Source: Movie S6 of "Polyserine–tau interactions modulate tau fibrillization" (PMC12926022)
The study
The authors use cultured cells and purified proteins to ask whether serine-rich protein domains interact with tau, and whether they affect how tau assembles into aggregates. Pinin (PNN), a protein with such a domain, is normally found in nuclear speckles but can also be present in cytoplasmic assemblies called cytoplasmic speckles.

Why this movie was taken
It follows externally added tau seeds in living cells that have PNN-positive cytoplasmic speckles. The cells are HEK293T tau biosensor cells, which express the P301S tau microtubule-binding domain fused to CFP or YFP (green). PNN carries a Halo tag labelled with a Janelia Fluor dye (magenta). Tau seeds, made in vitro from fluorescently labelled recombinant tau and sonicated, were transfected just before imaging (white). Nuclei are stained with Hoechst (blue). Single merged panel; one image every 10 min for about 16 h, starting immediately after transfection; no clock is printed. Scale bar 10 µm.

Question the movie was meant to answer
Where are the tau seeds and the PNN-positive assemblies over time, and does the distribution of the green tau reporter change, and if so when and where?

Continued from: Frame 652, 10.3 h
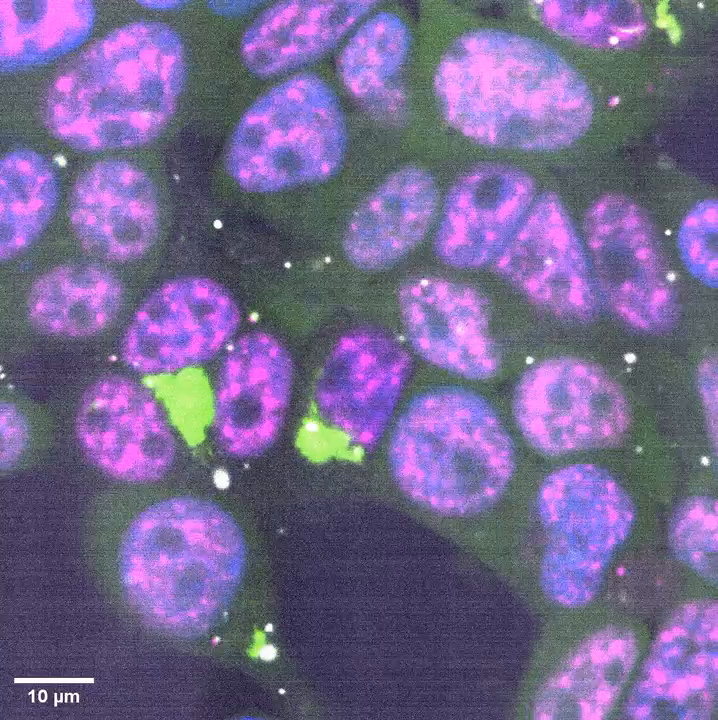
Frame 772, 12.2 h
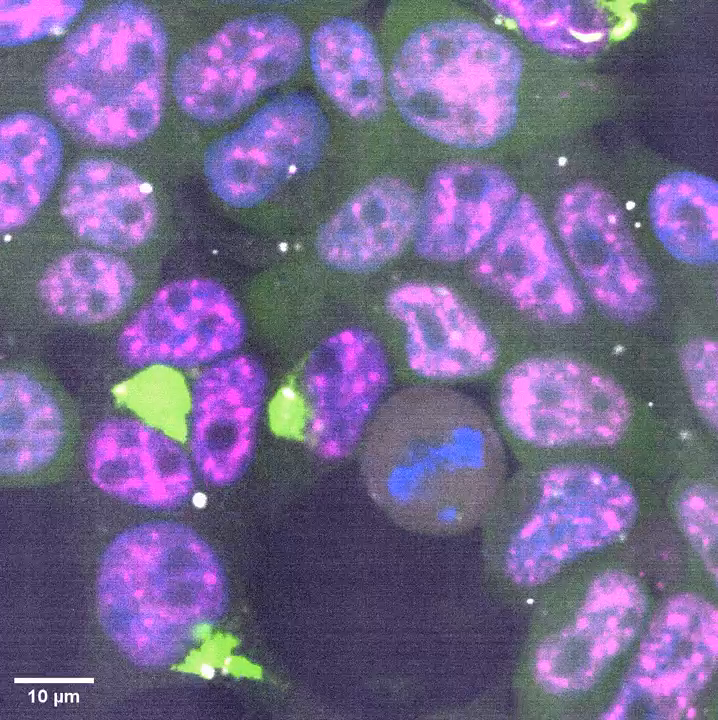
The large lower cell is now converting its tau throughout the cytoplasm. Granular foci surround its seed-linked inclusion by 10.7-11.0 h, and a second inclusion appears in its tapering process. By 12.2 h they form a ragged mass about 11 µm long, with seed still embedded. Reporter haze fades from cytoplasm and nucleus together, suggesting soluble tau exchanges between them and feeds the aggregate. A paler focus at the nuclear edge, from 11.1-11.3 h, could be intranuclear or overlying. The nearby PNN-seed body is not tracked reliably beyond 11.0 h, so any role remains uncertain.

The two older inclusions become smoother and more compact without clearly enlarging, consistent with exhausted soluble reporter and continued packing. In the upper-right cell, the streak along the nucleus thickens in place into a bright crescent over 4 µm long, turning from PNN-coloured to nearly white. Steady growth in place fits reporter assembling with nuclear PNN better than a passing seed; in these biosensor cells, nuclear tau aggregates form in speckles after cytoplasmic ones, without exogenous seed (PMC12934672).

An inclusion-free cell enters mitosis between 11.6 and 11.9 h: it rounds up, and PNN leaves its speckles for a haze whose last punctum is gone by 11.9 h. By 12.2 h its chromosomes form a plate with an apparently unaligned one. The PNN-seed body beside the lobed nucleus is lost from 12.1 h, having converted no visible reporter.

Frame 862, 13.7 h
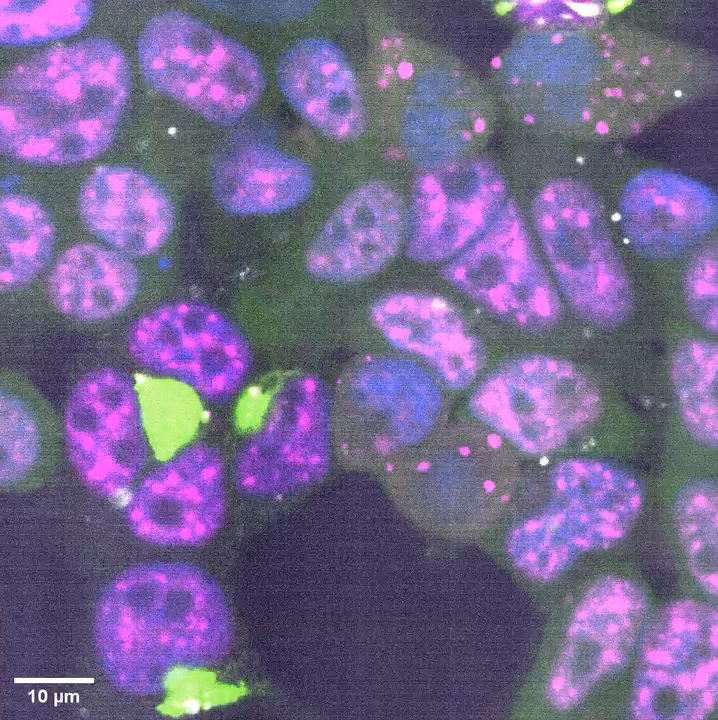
Two cells divide and show one way that cytoplasmic PNN bodies arise: at mitotic exit. The rounded cell enters anaphase by 12.7 h, when the first PNN puncta emerge from its haze, and has two daughters with distinct bodies by 12.9 h. The large upper cell condenses its chromosomes by 12.6 h and separates them by 13.2 h, again with bodies appearing. Falling mitotic kinase activity probably lets dispersed speckle proteins re-condense before the nuclei reimport them. By 13.7 h one daughter of the first division has fewer bodies and faint nuclear PNN; the other daughters stay PNN-poor in the nucleus. The earlier lower cell's bodies at 3.2-4.0 h fit this stage, but PNN-seed bodies beside nuclei never seen dividing show that mitosis need not be their only source.

One daughter's PNN body overlaps seed at 13.4 h only, and no daughter shows a reporter inclusion, so PNN bodies alone do not trigger conversion.

The established inclusions stay compact, except that the second colony's extends fine reporter strands over its nucleus from 13.0 h, perhaps renewed fibrillar growth or aggregate entering focus. The upper-right cell's nuclear crescent reaches about 5 µm, and further pale patches appear along the same nucleus.

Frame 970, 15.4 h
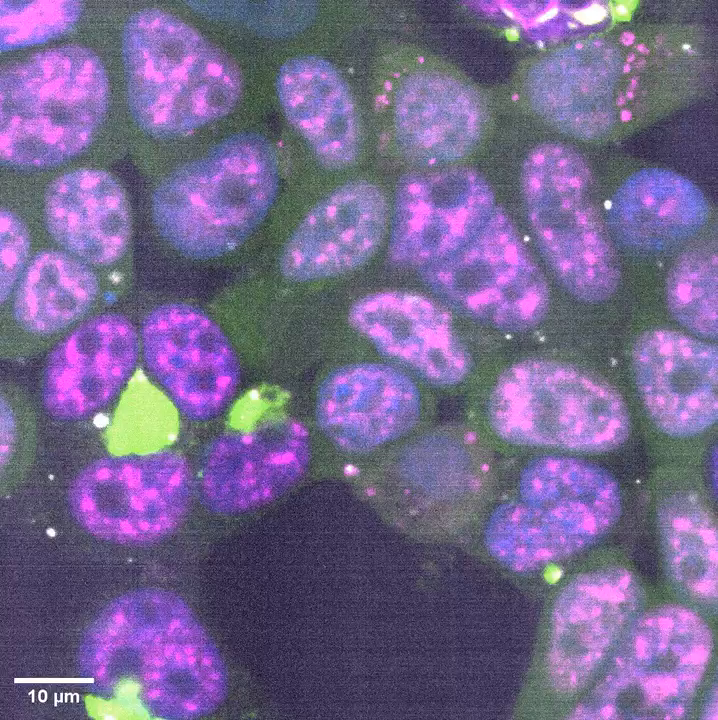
A fresh tau conversion begins late, so some seed becomes competent many hours after delivery. Seed overlaps a lobed nucleus on the colony's right side from 14.0 h and carries a faint reporter tint at 14.2 h; a compact reporter focus stands at that nucleus's lower edge by 14.3 h and is 2-3 µm across by 15.4 h, with seed still in its core. The positions follow on from image to image, so the focus probably formed on that seed after it escaped a vesicle. No distinct PNN body accompanies it, although nuclear PNN would have masked one at the start.

The newly divided cells reimport PNN at different rates. One daughter of the first division has clear nuclear speckles by about 14.3 h, while its sister's nucleus stays PNN-poor as its bodies dwindle. Of the upper pair, one regains faint nuclear puncta and the other gathers its bodies beside the nucleus. A PNN-seed body stays with the first pair from 13.8 h without conversion, so lasting overlap is not enough within this time.

The second colony's strands become loops with dark gaps beside the nucleus, perhaps aggregate packing around organelles. The main-colony inclusion barely grows, its nuclei shifting around it.

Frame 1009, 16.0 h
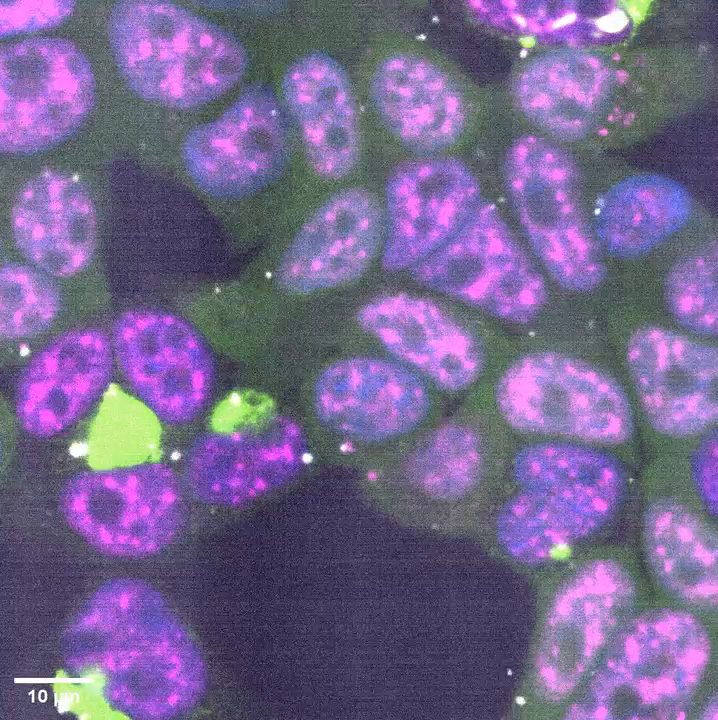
The upper pair of daughters is finishing mitotic exit: PNN is returning to the nucleus and speckles are re-forming. The left daughter's cytoplasmic bodies are nearly gone by 15.8 h as clear nuclear speckles appear; its sister follows, its larger bodies shrinking into small puncta by 16.0 h. The slow daughter of the first division lags. Its nucleus gains mainly diffuse PNN from 15.6 h, with few distinct speckles, suggesting import precedes speckle assembly. Its large body is gone by 15.9 h (dissolved or out of focus), while the PNN-seed body at its edge persists without converting reporter.

No new conversion appears. The late focus stays about 2 µm and now overlaps the lobed nucleus, probably from above or below. Older inclusions hold their size in reporter-depleted cells, as expected once soluble tau runs low. Nearby cells pull apart, widening a gap.

Over the movie, PNN met seed repeatedly, yet conversion occurred in only a few cells, and mitotic PNN bodies were not sufficient for it.

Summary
Soluble tau reporter fills the cells until accessible seed templates its assembly. Seeds first gather at colony margins (0-1.3 h), then appear beside or over nuclei, while PNN stays mainly in nuclear speckles. The first reporter focus emerges at 4.1-4.4 h at a PNN-seed cluster beside an interphase nucleus and grows to about 4-5 µm by 6.2 h. Later conversions are scattered: reporter foci appear at the upper-right edge from 7.6 h, possibly in an already converted cell. A granular patch starts at 7.8-7.9 h, about 3 µm from a seed cluster, and fills the space between three nuclei within an hour (8.7-9.6 h). Reporter appears on a seed clump at 9.1 h and spreads through the large lower cell by 12.2 h, and a small focus forms on seed at 14.2-14.3 h. Reporter haze fades around the large inclusions, which then grow little, as expected when soluble tau runs low. The long, variable lag probably reflects seed uptake and vesicle escape. Dividing cells meanwhile disperse PNN, form cytoplasmic bodies and rebuild nuclear speckles, most clearly at 12.7-16.0 h.

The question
Partly answered. The reporter clearly changes, from diffuse (0.0-4.0 h) to inclusions beside nuclei (6.2, 10.3 and 16.0 h), in only a few cells. Seed abuts or is embedded in the inclusions followed from the start. The first inclusion arose at a PNN-seed body, probably a cytoplasmic speckle since its cell was not dividing, and PNN stayed visible at its edge to about 8 h. This fits earlier work in which tau aggregates often start beside such bodies (PMC9934293). The conversions at 7.9 and 14.3 h showed no distinct cytoplasmic PNN body, and the thin PNN-coloured rim on the seed converting at 9.1 h is uncertain. Other PNN-seed contacts, including those at 3.5-4.0 h, 8.8-11.9 h and 13.8-16.0 h, produced no visible inclusion. A merged single plane, bright-signal masking and no PNN-depleted control leave causation open.

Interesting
First, mitosis supplies many cytoplasmic PNN bodies, probably mitotic interchromatin granules, and several hold seed. I am fairly confident of the timing (12.7-13.7 h). The cell converting at 14.3 h is probably the one that formed PNN bodies at 8.3-8.6 h, but its PNN-seed body disappeared first. In the companion PNN movie (Movie S5), a PNN-seed body in a cell leaving mitosis does later gain reporter. Synchronised or arrested cells, with SON or SRRM2 staining, would test whether such bodies raise the odds of conversion.

Second, reporter haze fades from nuclei as well as cytoplasm in converted cells (10.3 and 16.0 h), suggesting one exchanging pool drained by the inclusion. I am fairly confident, because an unconverted neighbour kept its level. Separate-channel quantification and photobleaching would test exchange.

Third, the upper-right converted cell grows a crescent along its nucleus, from a thin PNN-coloured streak at 8.6 h to a white body 4-5 µm long by 13.0 h, with more patches later. This could be reporter assembling with nuclear PNN; other work finds nuclear tau aggregates in speckles after cytoplasmic ones, without exogenous seed and dependent on SRRM2 rather than PNN (PMC12934672). Confidence is moderate, since seed or reporter in a nuclear fold could look the same. Confocal stacks with separate channels, a lamin marker and SRRM2 depletion would help.

